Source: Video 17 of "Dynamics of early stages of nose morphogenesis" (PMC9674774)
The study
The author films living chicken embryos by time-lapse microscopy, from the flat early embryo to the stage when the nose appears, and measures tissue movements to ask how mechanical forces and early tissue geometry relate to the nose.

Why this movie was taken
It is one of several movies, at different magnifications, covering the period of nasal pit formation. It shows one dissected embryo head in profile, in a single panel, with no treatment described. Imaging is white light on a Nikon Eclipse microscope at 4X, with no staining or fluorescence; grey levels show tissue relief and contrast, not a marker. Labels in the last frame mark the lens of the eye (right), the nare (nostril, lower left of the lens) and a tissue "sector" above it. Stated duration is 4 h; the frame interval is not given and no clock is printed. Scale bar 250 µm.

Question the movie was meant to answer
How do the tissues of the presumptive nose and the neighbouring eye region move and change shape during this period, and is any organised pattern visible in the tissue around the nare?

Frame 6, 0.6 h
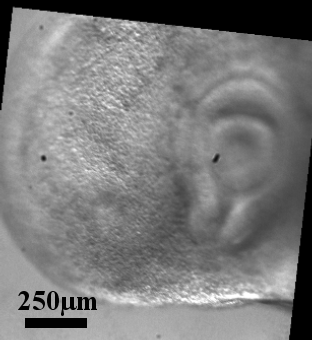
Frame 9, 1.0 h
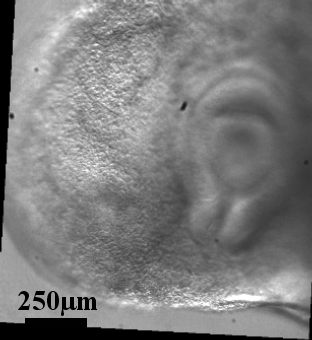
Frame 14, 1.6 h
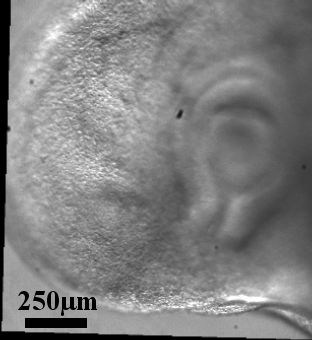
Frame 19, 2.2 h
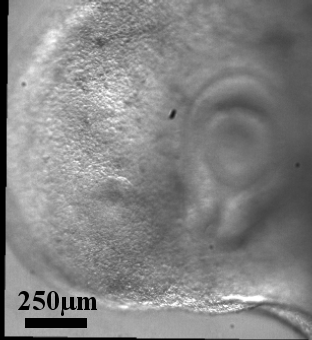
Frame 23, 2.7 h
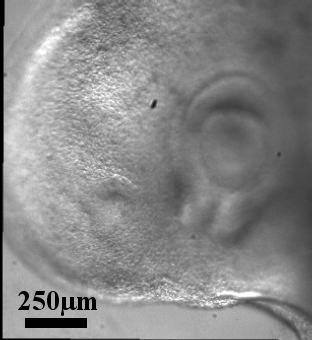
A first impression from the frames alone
The lens and cup opening narrow along the nose-eye axis while their height holds. The notes measured lens height only. By eye on the contact sheets, the lens outline is nearly circular near 0.6 h but a dorsoventral oval by about 3.0 to 3.9 h, with width down roughly 10 to 20 per cent and height unchanged. The dark crescent dorsal to the lens also shortens along the same axis. The eye therefore narrows in the direction in which the neighbouring ectoderm shortens most. Inference: either the eye is squeezed by converging tissue, or the head rolls. Roll would make a flat cup opening look oval but leave a spherical lens round, so the lens and cup together could separate real strain from foreshortening and show how much of the reported 21 per cent area loss is real. Refocusing onto a different lens edge is a serious alternative.

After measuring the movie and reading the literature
Apparent squeezing of chick eye is mostly imaging
In this film of a living chick head the lens seems to turn from round to oval as the skin beside it contracts toward the forming nostril, but measurement finds no clear narrowing of the lens toward the nose, and the shadow above it shortens mainly while the head is turning under the lamp.

Tests that cannot be run come first: there is no z-stack, second view or lamp record, so roll and lighting cannot be measured directly. One tracking method also speaks against my conclusion.

As the chick nostril forms, the skin between it and the eye shortens. The first reader thought the eye narrowed with it: a lens 10-20% narrower at constant height, and a shorter dark crescent above it.

The lens part does not hold. Whole-lens registration, validated on synthetic squeezes, gives width x0.99 and height x0.97 from frame 6 to 33, and 0.96 and 0.94 from frame 13. Radial edges give 0.94 on both axes. Outline fits scatter without trend. Against this, free patch tracking gives lens width 0.81-0.84 and cup width 0.88 at nearly constant height; the lens value moves to 0.92 by 0.94 in the nine best-textured patches, but the cup value was not re-tested. Width also dips below height near the frame 22-23 refocus, and a smaller window is unstable. Scatter is thus 5-10%, and a smaller squeeze is not excluded. The oval look probably comes from an outline that is broken early and continuous late.

The crescent does shorten, mainly at its posterior end: 34° to 54° around the lens in frames 3-16. Over that time the raw image rotation falls from 10° to 1°, because a turning head was derotated. If the lamp is fixed, relief in the skin should turn as well. It does, by about 1° per degree in two regions, in the same sense as the posterior tip. The fit is incomplete: the tip moves twice as far, the anterior tip moves the other way early, relief drifts after the rotation ends, and at one of three thresholds the tip continues. Lighting is therefore the favoured cause, not a shown one, and roll remains open.

Other embryos: 0 of 3 measured movies show lens narrowing along the nose-eye axis. In Video 16 width and height fall 2-3%; in Video 18 the lens grows on both axes; in Video 15 it narrows mainly across that axis, in a head whose eye sits near the silhouette.

The neighbouring skin shortens to 0.86 along and 0.93 across, in line with the contraction the paper reports (Figs 9, 10). Fig. 7b shows only this movie's end state. The passages, figures and supplement text read give no lens or cup widths. The nearest other paper opened, on zebrafish cup flow, is a different process. I conclude mostly artefact, low interest.

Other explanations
Head roll foreshortening a flat cup (about 20%). For: the head turned in plane; lens proportions roughly hold; cup-ring patches narrow to 0.884; the lens drifts about 12 px anteriorly; in Video 15 the lens lies near the silhouette and its image changes. Against: no net crescent change after frame 16 at two of three thresholds, when most of the drift happens. The posterior rim is too faint to fit, so this stays open.

Eye squeezed by converging tissue (about 7%). For: ectoderm shortens 14% on that axis; free patch tracking gives lens 0.81-0.84 and cup 0.884. Against: whole-lens registration and radial edges give equal factors on both axes; 0 of 3 other movies show narrowing along the nose-eye axis.

Small isotropic lens shrinkage of about 5% after frame 13, real or refocus: may coexist, cannot tell; against frame 6 it is only 1-3%.

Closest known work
PMC9674774 (opened): same movie; reports oculo-nasal contraction, in agreement with my ectoderm strain; no lens or cup narrowing found. Nearest other opened: PMC6395882 (passages): zebrafish tissue flow around the cup rim and fissure formation; a real eye rearrangement, no squeeze by nasal ectoderm, other species. PMC4337729 and PMC5110244 (abstracts only): epithelial flow and intrinsic basal constriction in zebrafish cup formation. Left as new: nothing biological; only the measurement that the lens does not clearly follow the skin in this one film.

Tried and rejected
Patch tracking on lens and cup rings as strain: posterior patches lack texture and the lens result changes with texture threshold. Cup rim width from rim minima: jumps between edges. Automatic outline in Video 18: failed dorsally, replaced by edge and affine measurement. A first statement that the crescent stops by frame 16 was narrowed after the threshold test. A first statement that Video 15 could not be measured was replaced. Apportioning ectodermal area loss between strain and roll: not possible in this movie.

